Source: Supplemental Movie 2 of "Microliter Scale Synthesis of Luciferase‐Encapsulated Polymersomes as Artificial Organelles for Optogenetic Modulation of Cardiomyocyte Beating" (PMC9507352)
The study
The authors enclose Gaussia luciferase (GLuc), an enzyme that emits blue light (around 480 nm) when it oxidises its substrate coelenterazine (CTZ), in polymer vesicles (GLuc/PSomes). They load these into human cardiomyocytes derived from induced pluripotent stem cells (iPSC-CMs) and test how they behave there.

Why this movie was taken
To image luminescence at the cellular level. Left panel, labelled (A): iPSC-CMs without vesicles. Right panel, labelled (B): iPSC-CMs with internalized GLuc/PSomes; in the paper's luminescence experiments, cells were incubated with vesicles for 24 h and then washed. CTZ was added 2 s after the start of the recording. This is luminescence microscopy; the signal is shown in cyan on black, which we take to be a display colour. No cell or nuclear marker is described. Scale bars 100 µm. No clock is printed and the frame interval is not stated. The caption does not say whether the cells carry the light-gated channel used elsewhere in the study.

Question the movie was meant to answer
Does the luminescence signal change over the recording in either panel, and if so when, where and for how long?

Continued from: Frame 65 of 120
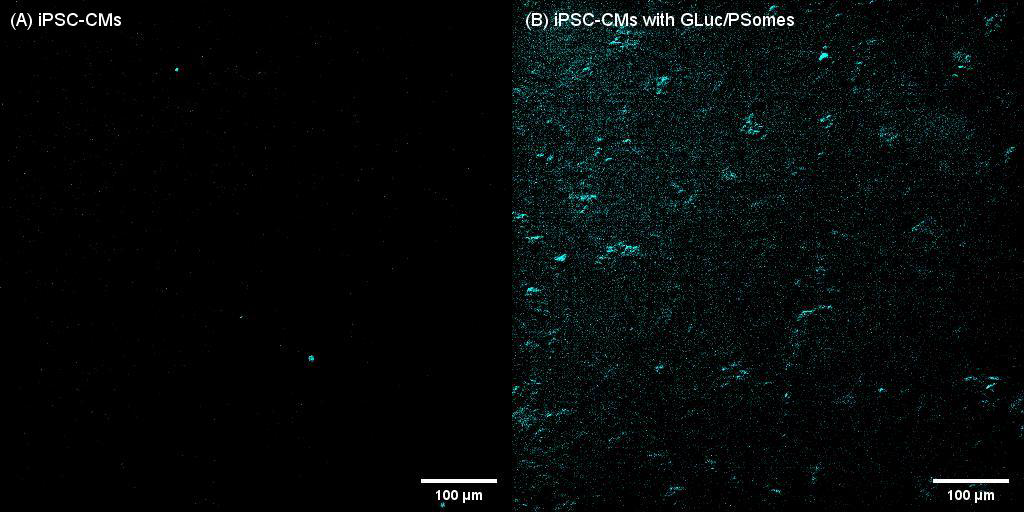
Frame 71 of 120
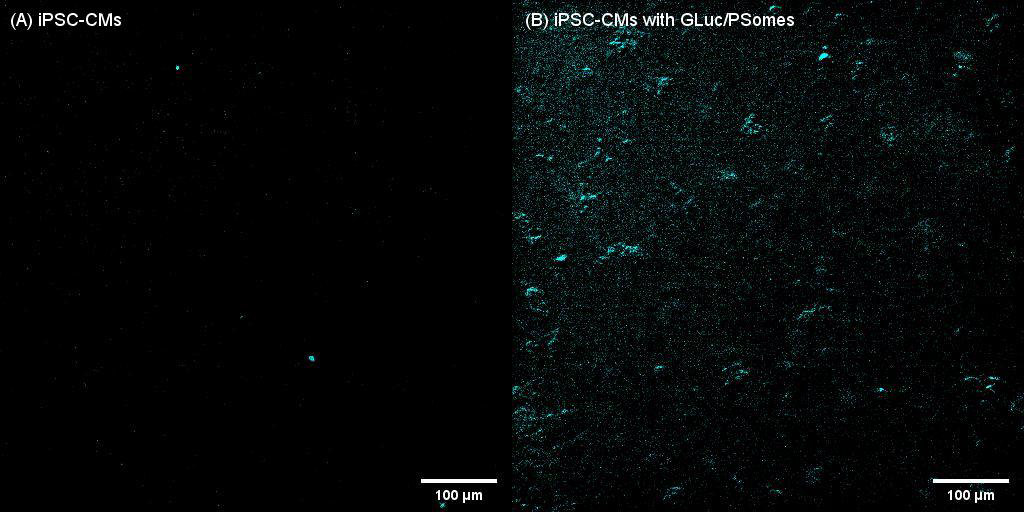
The loaded culture's GLuc output slips by about a seventh, the clearest fall since the early plateau. The weak light between foci thins on both sides of the field, and the curved focus dims along with it rather than on its own. The dense foci hold their positions and stay lit, losing less. Gradual GLuc inhibition or a falling CTZ supply still explains this equally well, and flicker of this size has partly reversed before.

The side that led is still brighter more than fifty frames after the peak. Slow mixing of CTZ should have evened out by now unless the frames are very closely spaced. The unloaded culture's faint scatter has been denser on the same side, so uneven light collection probably explains much of the broad gradient; uneven vesicle loading or cell density could add to it. Released GLuc, mixing freely, would not make a lasting gradient by itself, but it could still supply evenly spread light.

The unloaded culture still shows only that faint scatter and its few persistent specks.

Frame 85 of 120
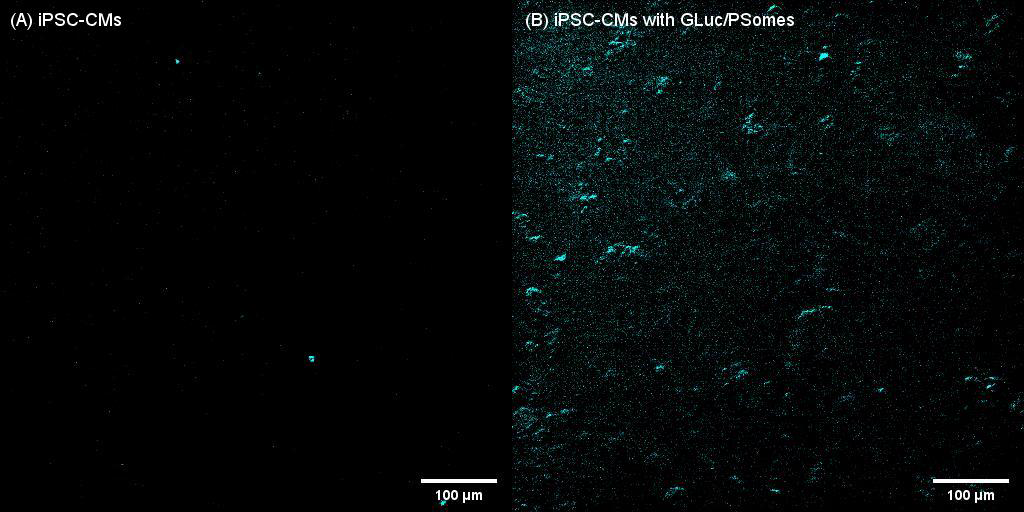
The loaded culture's GLuc is still emitting at nearly its previous rate, about seventy frames after the peak. The weak light between foci rises by about a tenth, falls back, and ends close to where it began, so the step down in the last note has not continued. Small patches and the curved focus vary by no more than flicker. The dense foci hold their positions, as retained GLuc still receiving CTZ and oxygen would.

In the unloaded culture, one speck creeps roughly 8 µm in a consistent direction and the speck at the field's edge creeps about 3 µm the same way, while the brightest speck stays put. This gradual movement supports something loose in the dish, probably debris or detached or dying cells carried by slow flow, although why it glows remains unknown. The unloaded cardiomyocytes still show no light comparable to the loaded culture, so the lasting glow continues to depend on the enzyme vesicles.

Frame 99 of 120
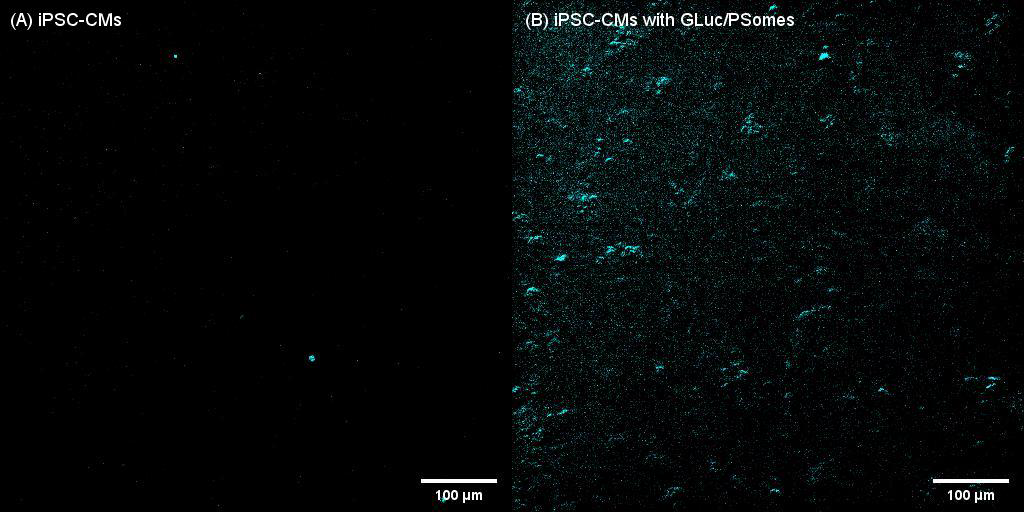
The loaded culture's GLuc is still turning over CTZ, with at most a slight further loss that stays within flicker. The curved focus and a few small streaks on the dimmer side look weaker in the last frame, but similar dips have reversed before, so I would not read them as individual cells shutting down. The dense foci keep their positions more than eighty frames after the peak, as expected if GLuc stays in or on the cells and its activity and CTZ supply fall only slowly.

In the unloaded culture, one speck drifts steadily by about 7 µm and another stays put. The one at the field's edge creeps about 4 µm in the same direction as the drifting speck and passes behind the scale label, which hides part of it. Two objects moving the same way beside a fixed one still fit loose debris or dying cells in slow flow. The unloaded cardiomyocytes develop no glow comparable to the loaded ones.

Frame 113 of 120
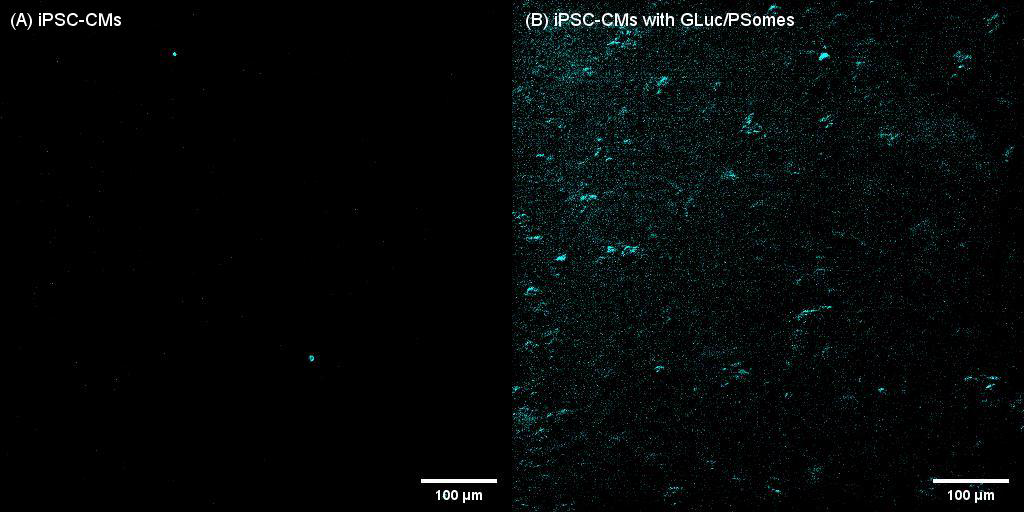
The loaded culture's GLuc is still emitting almost a hundred frames after its peak, with no decline beyond flicker over this interval. The weak light between foci and the foci themselves end where they began, and the curved focus brightens again, so its weakening in the last note was a fluctuation. Dense foci hold their positions. Retained GLuc, rationed by slow CTZ entry and balanced for now against inhibition or substrate loss, explains this best.

In the unloaded culture, the very faint scatter thins sharply at frame 103 and nearly disappears, which suits enzyme-free CTZ oxidation running down, although the suddenness may come from light slipping below the display cut-off. The speck at the field's edge does not vanish: it moves another 6 µm and continues behind the scale label, dimmer but still visible. Another speck creeps about 3 µm and a third stays put. The unloaded cardiomyocytes never approach the loaded glow.

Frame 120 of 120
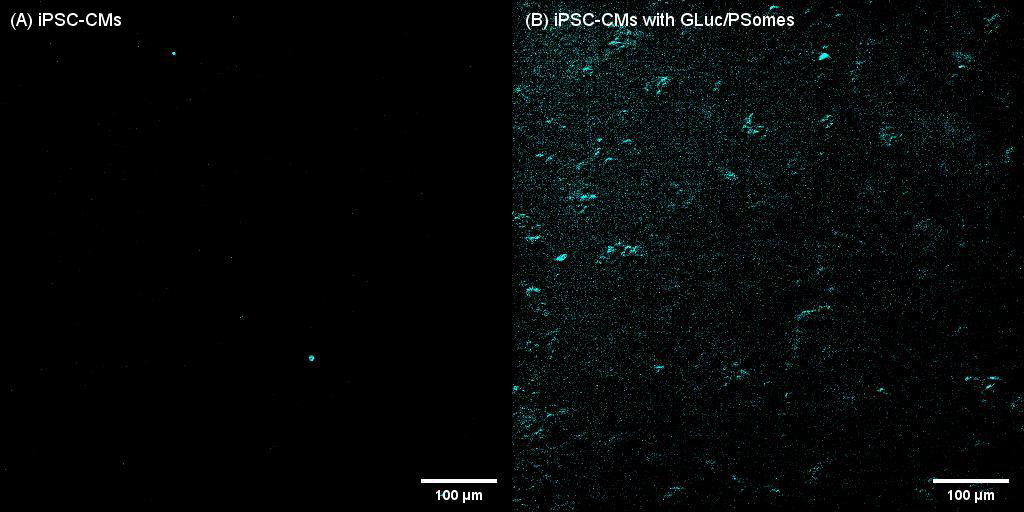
The loaded culture's GLuc is still emitting when the recording ends, with no net change beyond flicker over these last frames. The dense foci keep their positions, and small gains and losses in the streaks and the weak light between them reverse from frame to frame. Some active enzyme, CTZ and oxygen therefore remain together in or on the cells.

Over the movie, light rises across the loaded field from about frame 8, peaks at frame 16, loses more than half of its displayed brightness by frame 18, then declines by about a quarter more and stays level from about frame 71. Slow CTZ entry through membranes and polymer walls probably sustains it, while GLuc inhibition or falling CTZ weakens it. Without the frame interval, I cannot convert this into minutes or a decay rate.

The unloaded culture's remaining specks, including the one behind the scale label, move little. Its very faint, transient scatter is almost gone, and its cardiomyocytes never develop a glow comparable to the loaded ones.

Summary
Gaussia luciferase (GLuc), carried into cardiomyocytes in polymer vesicles, emits light when it oxidises coelenterazine (CTZ), without ATP. CTZ must first reach the enzyme, probably across cell membranes and the polymer wall. The loaded culture is nearly dark for seven frames. Light then climbs from frame 8 in foci and in the haze between them, peaks at frame 16, and loses more than half of its displayed brightness by frame 18. A long glow follows, slipping by about a quarter up to about frame 71 and then staying level to frame 120. Foci hold their positions throughout, as enzyme retained in or on cells would. A burst of readily reached enzyme or a CTZ pulse diluting as it mixed could explain the peak; slow CTZ entry probably sustains the glow. The unloaded culture shows a few specks and a very faint, transient scatter. If frames are evenly spaced and CTZ came at 2 s, each lasts at least about 0.25 s; otherwise nothing converts to seconds.

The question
Yes, luminescence changes, and strongly only in the loaded culture. It rises from frame 8, with the steepest steps around frames 12 to 14, peaks at frame 16, halves by frame 18 and persists to frame 120 at over a third of the displayed peak. The response covers the field almost in step, strongest on one side and in fixed foci. The unloaded culture has isolated specks that switch on, strengthen or move, and a scatter, tens to hundreds of times weaker than the loaded glow, that appears around frame 15, is strongest around frames 19 to 32 and has nearly gone after frame 102. The movie answers clearly whether and where light changes, and when in frames, but not for how long: the recording ends with light still on. The display hides the dimmest light, so fractions are approximate. It cannot show that the light comes from inside cells.

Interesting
1. Light comes as a brief burst that halves in two frames, then a glow lasting more than 100 frames. Free GLuc is inhibited by its own reaction (PMC7324543) and responds steeply to CTZ concentration (PMC3387026), so the burst could be either enzyme inhibition or a passing CTZ pulse, with slow CTZ entry feeding the plateau. The pattern is clear, the cause a guess, and a camera change is not excluded. Compare free GLuc, isolated vesicles and loaded cells at known intervals, then add CTZ again.

2. Light stays uneven, with streaks and arcs 20 to 50 µm long and one side brighter. The unloaded culture's faint scatter is brighter on the same side, so the broad gradient is probably light collection; the fixed foci more likely reflect vesicle distribution, though relief-like shading may be optical. Label vesicles, membranes and nuclei, and rotate the dish; quench surface enzyme to test internalization.

3. In the unloaded culture, the specks light only from about frames 7 to 15. One stays put and is about four times brighter at frame 71 than at frame 18; another travels roughly 36 µm by frame 120, and one at the edge moves about 16 µm the same way. CTZ can emit on meeting superoxide without luciferase (PMC4927601), so dying cells or debris oxidising CTZ are possible. The changes are clear, their identity very uncertain. Image with a viability dye, with and without CTZ, and in cell-free dishes.

